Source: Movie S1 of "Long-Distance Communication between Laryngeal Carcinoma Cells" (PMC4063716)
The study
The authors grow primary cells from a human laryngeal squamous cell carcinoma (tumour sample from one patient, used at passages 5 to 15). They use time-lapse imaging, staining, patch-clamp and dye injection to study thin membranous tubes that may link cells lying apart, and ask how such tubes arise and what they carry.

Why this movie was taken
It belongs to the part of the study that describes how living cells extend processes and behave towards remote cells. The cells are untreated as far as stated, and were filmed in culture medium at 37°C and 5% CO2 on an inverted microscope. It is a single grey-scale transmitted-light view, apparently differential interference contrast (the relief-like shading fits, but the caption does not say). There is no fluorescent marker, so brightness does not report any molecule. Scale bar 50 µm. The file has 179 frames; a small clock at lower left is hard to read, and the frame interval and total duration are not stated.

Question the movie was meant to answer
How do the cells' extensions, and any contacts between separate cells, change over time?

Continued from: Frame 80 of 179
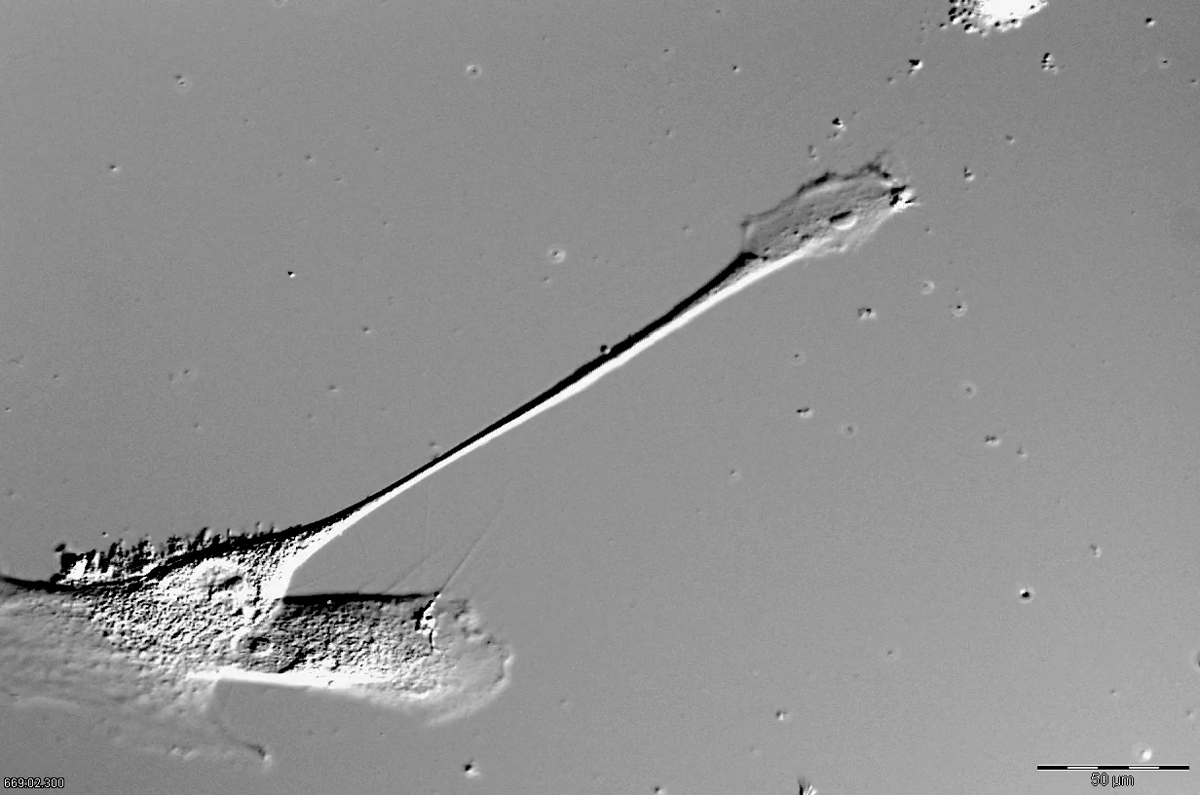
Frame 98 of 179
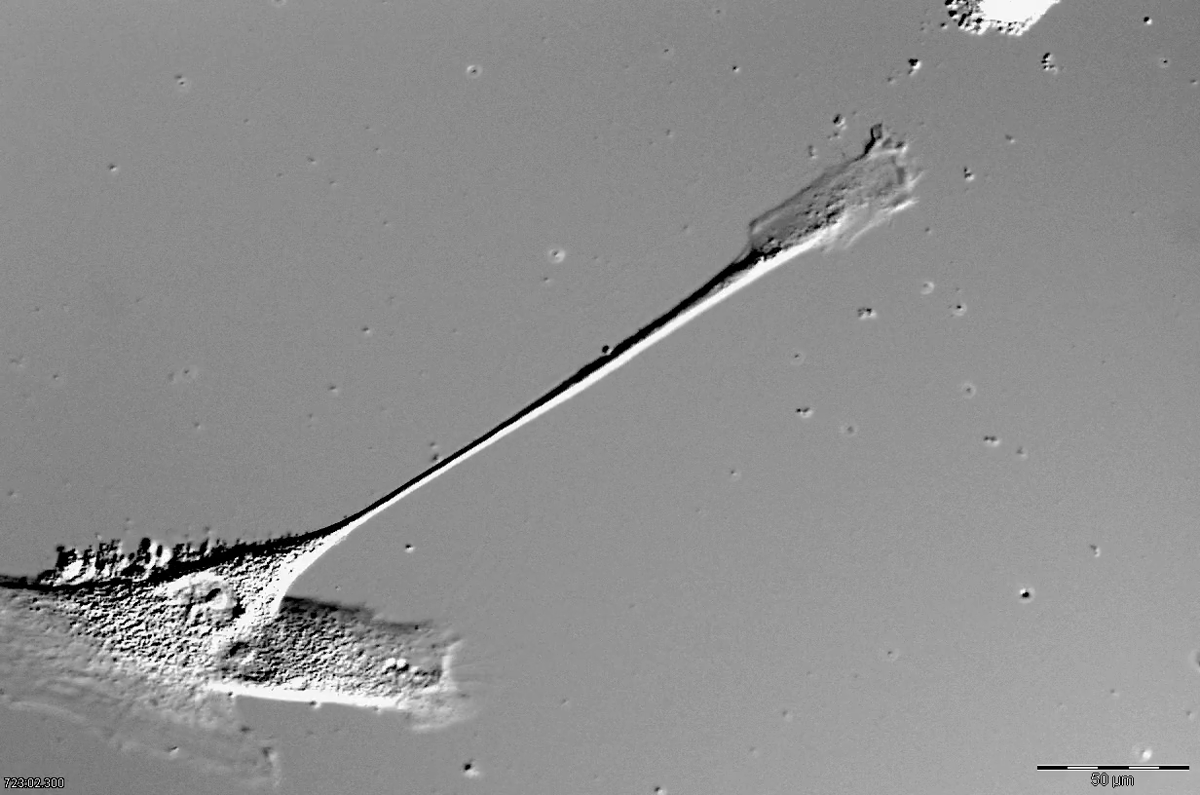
The lamella ends its recoil, makes one more attempt to advance, then withdraws its front. The knob at its corner flattens back into thin sheet and the fine threads toward the arm fade. Ruffling moves to the lower corner, then gathers at the outermost point, which pushes out several micrometres. The ruffles then collapse, and the front falls back roughly 20 µm into a blunt end, mostly near the close of the interval. Faint streaks beyond it are probably retraction fibres. Protrusion that outran adhesion and then yielded to contraction would fit. Rounded bright profiles near the blunt end may be macropinosomes left by folded ruffles.

The arm's fan divides its ruffling between two corners. The one facing the remote cell gains about 10 µm while the other barely moves, leaving roughly 40 µm without a visible bridge. That is weak evidence for steering, since the corners fluctuate. The fan's oval profile is gone. If the clock counts minutes, this took 54.

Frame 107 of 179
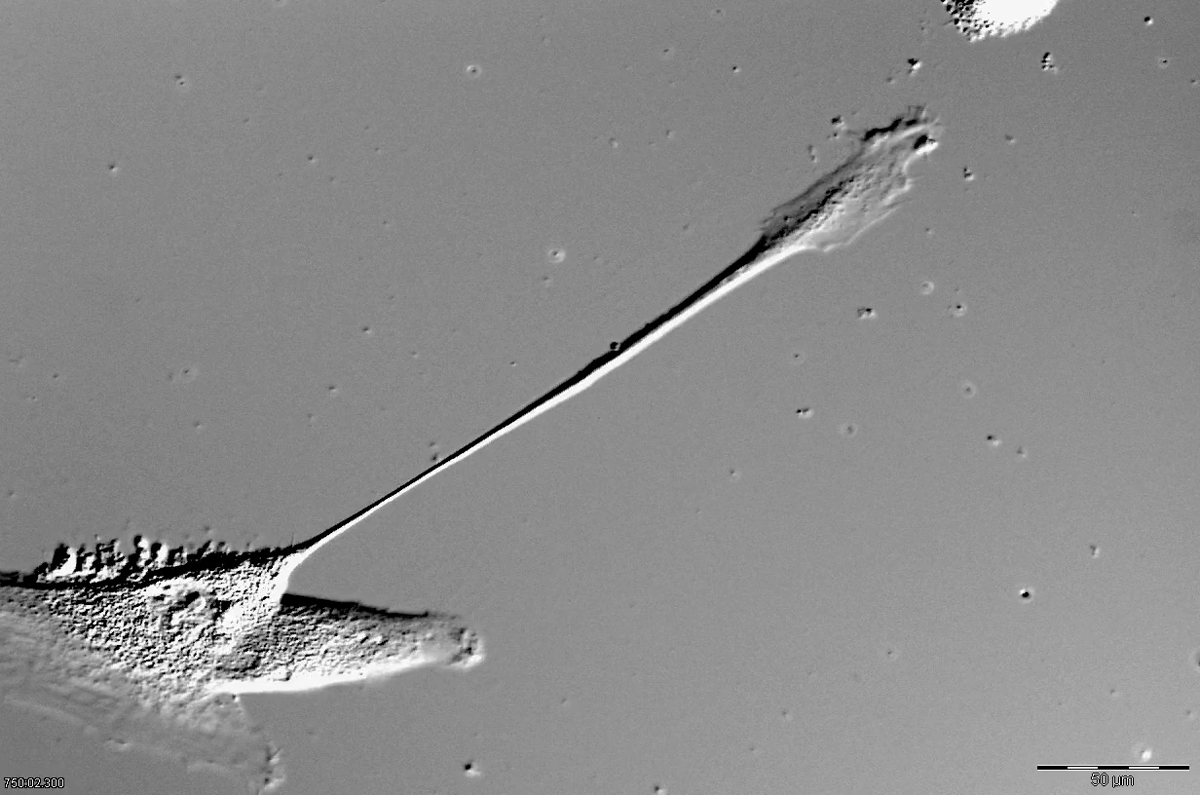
Both protrusions are becoming slimmer and more focused. The lamella reshapes its blunt end into a tapered tongue: its lower front corner withdraws early while the outer corner advances about 7 µm and keeps ruffling. Its flanks then straighten, probably through contractile actin bundles, leaving a small folded cap as the active edge. The rounded profiles behind the front fade, so if they were macropinosomes they were short-lived or left focus.

The arm's broad conical base draws in gradually, most visibly near the end, so the arm-body junction shifts about 20 µm toward the body and the proximal shaft thins. Contraction of the body, or loss of adhesion under the base, could pull cytoplasm back and leave a slender stalk. The arm thus lengthens from both ends.

Its fan gathers protrusion at one corner. A thin projection surges ahead, then partly falls back, leaving a net gain of about 10 µm and a gap of roughly 30 µm. The approach strengthens, but does not prove, steering; no bridge is visible.

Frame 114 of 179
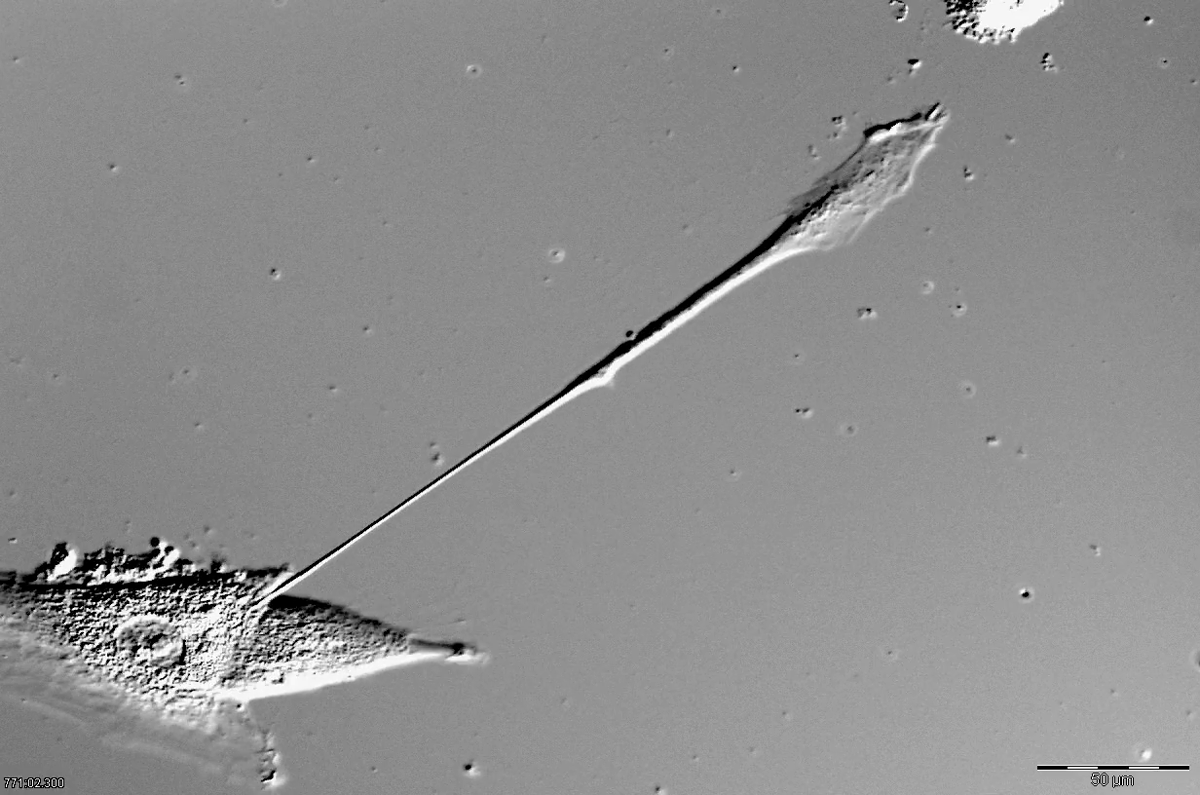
The arm is being drawn into a slender tether while its distal part pulls away. Its root retreats about another 20 µm into the body, where a ridge now follows the furrow, and the proximal half of the shaft thins. A particle on the shaft moves about 6 µm outward, roughly keeping pace with the tip, so the shaft is probably stretching or sliding outward rather than growing only at its tip. Cytoplasm stays thicker beyond mid-shaft, where a small triangular sheet appears on one flank, perhaps a new adhesion or protrusion.

The tongue loses its folded cap within two recorded intervals. Its cytoplasm draws back while the tip holds, leaving a thin process that then thickens into a spike with a folded end. This repeats the earlier withdrawal around a held tip.

The fan's rear narrows and its leading corner gains about 5 µm, averaging roughly 0.2 µm/min. About 25 µm remains, with no visible bridge. The nucleus in the arm's body is clearer, but cell number remains undecided.

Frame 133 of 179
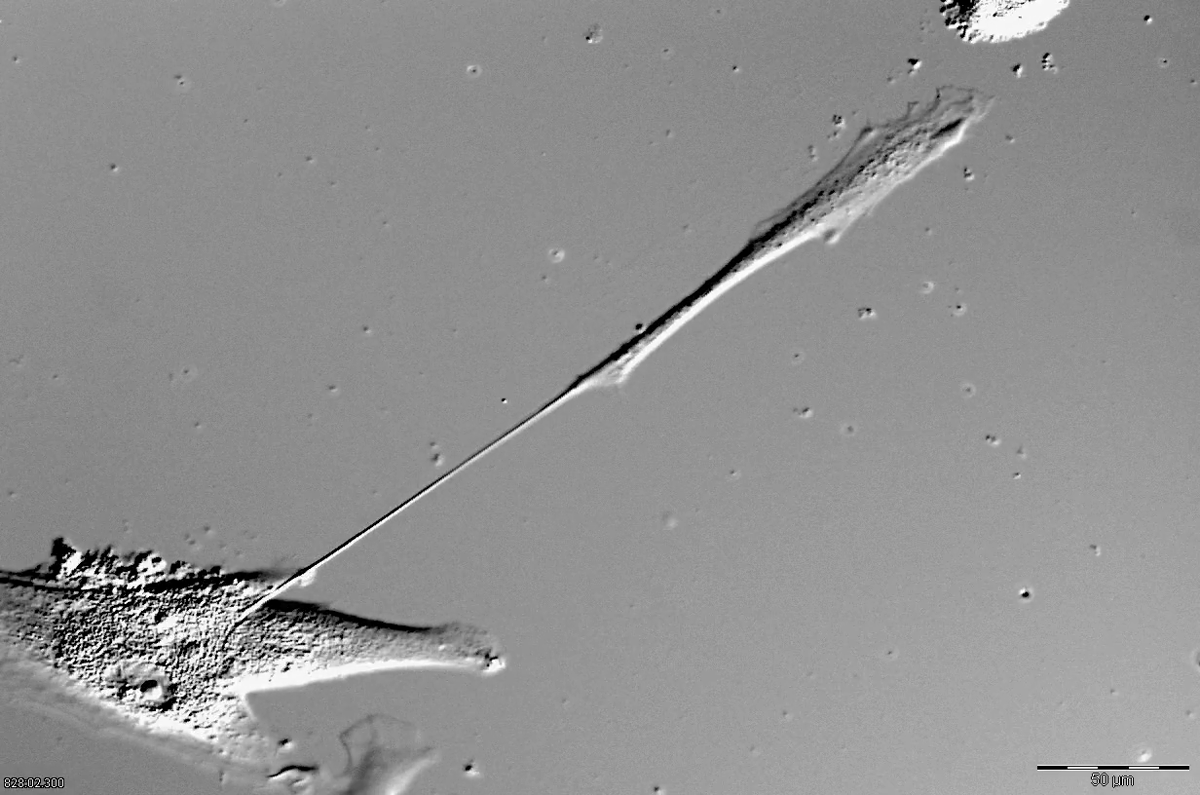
The arm is sorting its cytoplasm into a spreading distal part and a thinning tether. Its proximal shaft narrows further, while granular cytoplasm stays beyond mid-shaft and reaches farther into the fan. The fan folds and unfolds with little advance, then opens into a thin, scalloped sheet and gains most of its roughly 14 µm late. About 15 µm separates its nearest edge from the remote cell, with no visible bridge. The shaft particle moves only about 4 µm outward, so tip growth now probably outpaces stretching.

The tether's root runs deeper into the furrow, and a small swelling appears near it, perhaps trapped cytoplasm or a local protrusion. The nucleus-like outline in the arm's body moves about 14 µm away from the tether, mostly early, showing a round inner profile, perhaps a nucleolus.

The tongue's spike refills into a broad, blunt process, so its slenderness was reversible. Late on, a folded sheet advances from below the body, from the adjoining sheet or another cell.

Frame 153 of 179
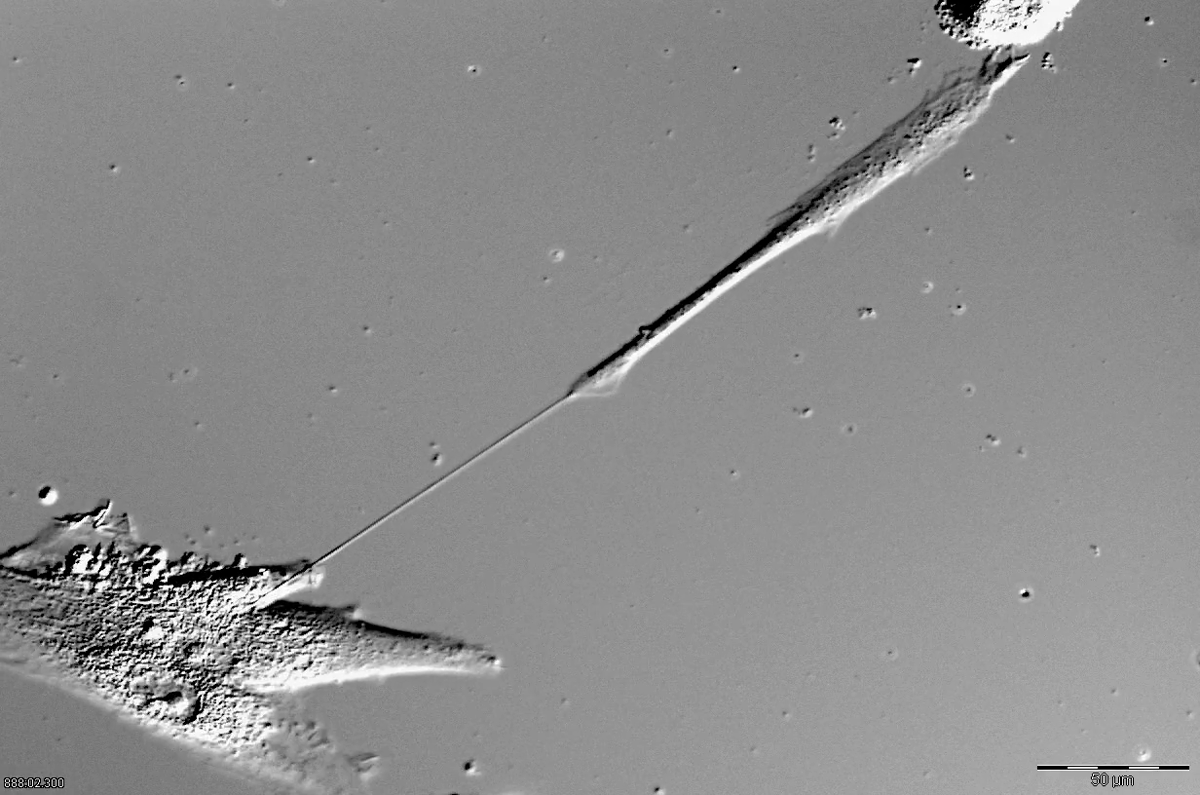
The arm reaches the remote cell's margin, so the long approach ends in apparent contact. The tip first surges to within about 5 µm, then stalls and throws out thin spikes that fold back. About 18 minutes before this frame, one thin spike or edge-on ruffle crosses the last few micrometres, and within one recorded interval it has broadened into a neck that stays at the margin. The first link is thus a short, slender process that fills in quickly. Overall the tip gains about 20 µm (0.3 µm/min). Touching, adhesion and overlap look alike here, and fusion or exchange of contents cannot be judged. Steering remains possible, but growth along the arm's axis could also have brought it here.

The fan narrows as its upper flank withdraws, leaving short, fibre-like streaks. The point where thick cytoplasm meets the tether hardly moves, so the late gain is mainly tip growth. The tether thins to roughly a micrometre or less, a nanotube-like calibre. It swings sideways by about 2 µm while staying straight, so it is probably under tension and not stuck down along its length, though nothing shows whether it is hollow.

The tongue tapers again. The folded sheet below withdraws, then granular lamella spreads from the body's lower margin while a ruffling sheet spreads from its upper margin.

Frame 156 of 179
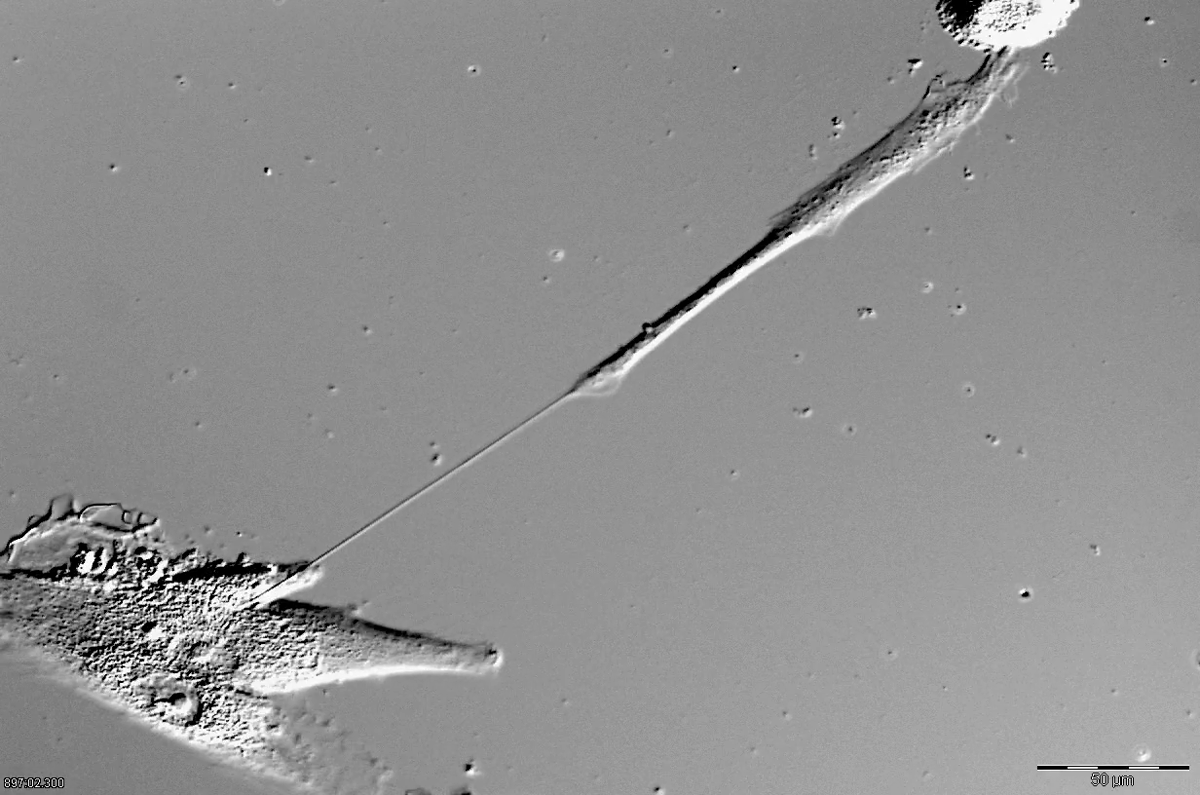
The arm holds its contact with the remote cell while protrusion shifts to the flanks just behind it. The pointed corner on one flank folds and draws back, leaving faint thin sheet, while the opposite flank spreads a small curled ruffle. The narrow tip has now stayed at the neighbour's margin for about 27 minutes, far longer than the arm's ruffles last, which favours adhesion over a passing touch, although overlap remains possible. The tether stays straight and its junction with thick cytoplasm hardly moves, so contact brings no visible jump in pull or flow of cytoplasm.

The sheet at the body's upper margin broadens over successive intervals, its folds turning into looped edges, as expected of rapid actin-driven ruffling. Some loops could be macropinocytic cups. A round particle that had earlier drifted freely disappears as the sheet nears it; further drift is the simplest explanation, though uptake is possible. In the body a second nucleus-like outline is visible again beside the first, which keeps both the two-cell and binucleate readings open. The lower lamella flattens its ruffle and spreads a few micrometres, while the tongue barely changes.

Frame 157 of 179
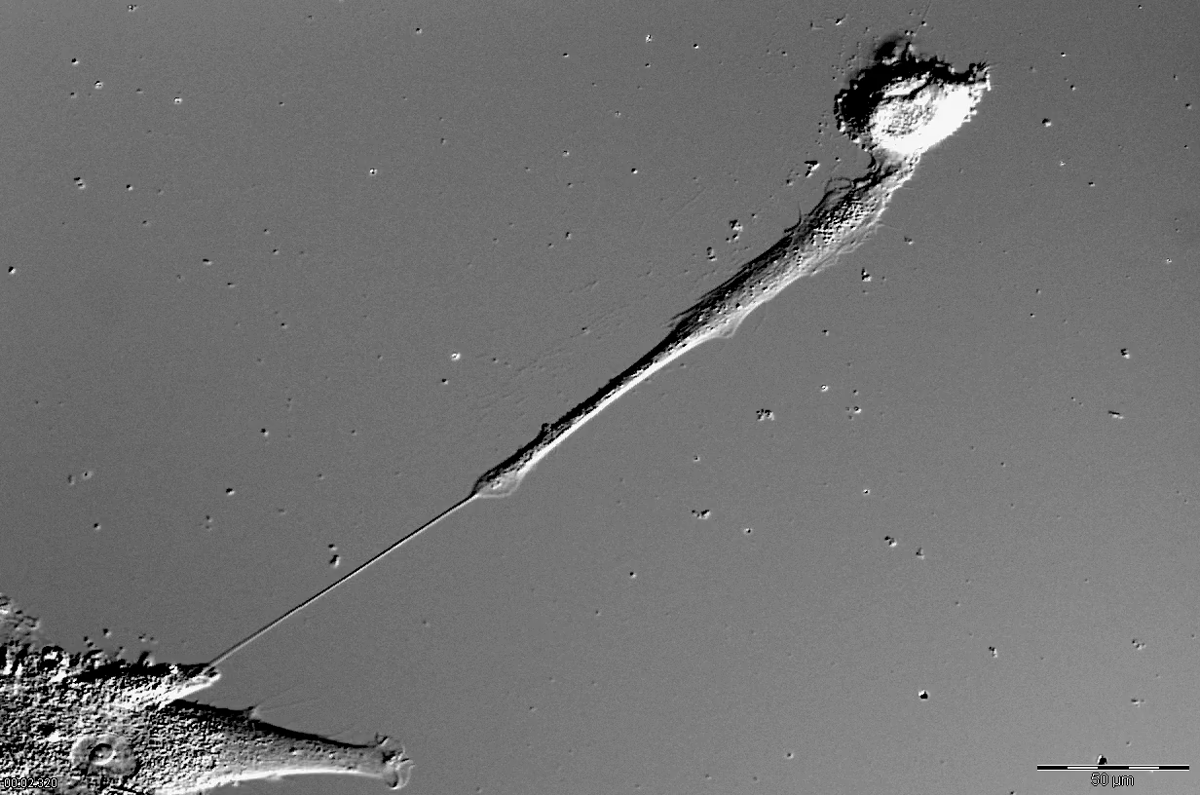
The arm keeps its link to the remote cell without a measurable pull. The field was re-centred and the clock restarts from zero, so the time since the previous frame is unknown; the folds behind the neck look so similar that the break was probably short. Against the debris, the contact, the tether's root and its junction with thick cytoplasm stay within a few micrometres. The shaft particle also holds its place, so the tether is neither lengthening nor reeling in, though it remains straight.

The remote cell, now wholly in view, is compact and thick, about 50 µm long, with a ragged, knobbly margin. It is therefore poorly spread; whether it is stressed, detaching or blebbing cannot be told from one view. The arm meets it across a neck several micrometres wide, still without evidence of fusion.

Just behind the neck, looped ruffles remain on one flank, and fine spikes stand out along the arm, probably filopodia or retraction fibres. Faint parallel streaks on the substrate beside the arm may be residues of withdrawn sheet, although sharper focus could have revealed them. The tongue's tip flares into a small fan with about 4 µm of advance, so its protrusion has restarted.

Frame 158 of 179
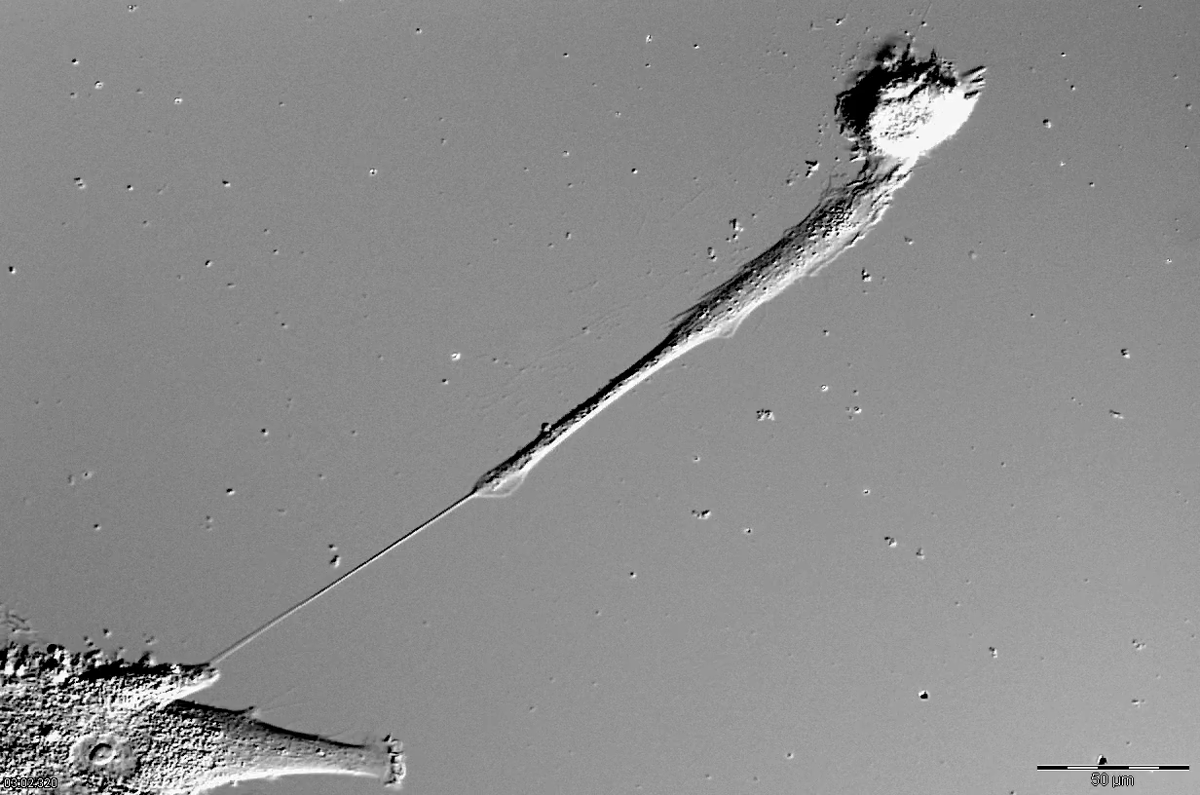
The arm keeps its contact while the membrane just behind it is remodelled. The looped ruffles on one flank and a curved spike beside them collapse onto the arm within this single interval, leaving low folds that run toward the neck. The opposite flank gathers its thin margin into a folded, scalloped rim. This is probably ordinary ruffle turnover, with actin disassembling or contraction pulling back unanchored sheet. Such a short lifetime makes the loops ruffles rather than lasting structures.

The tether's root, its junction with thick cytoplasm and the shaft particle do not measurably move, so the flank activity transmits no visible pull.

The remote cell replaces the ragged outer corner of its margin with short, parallel finger-like projections, so its edge is active; protrusion or retraction could each produce them. The tongue's small fan folds back by about 2 µm, so its restart did not persist. Fusion remains undecided.

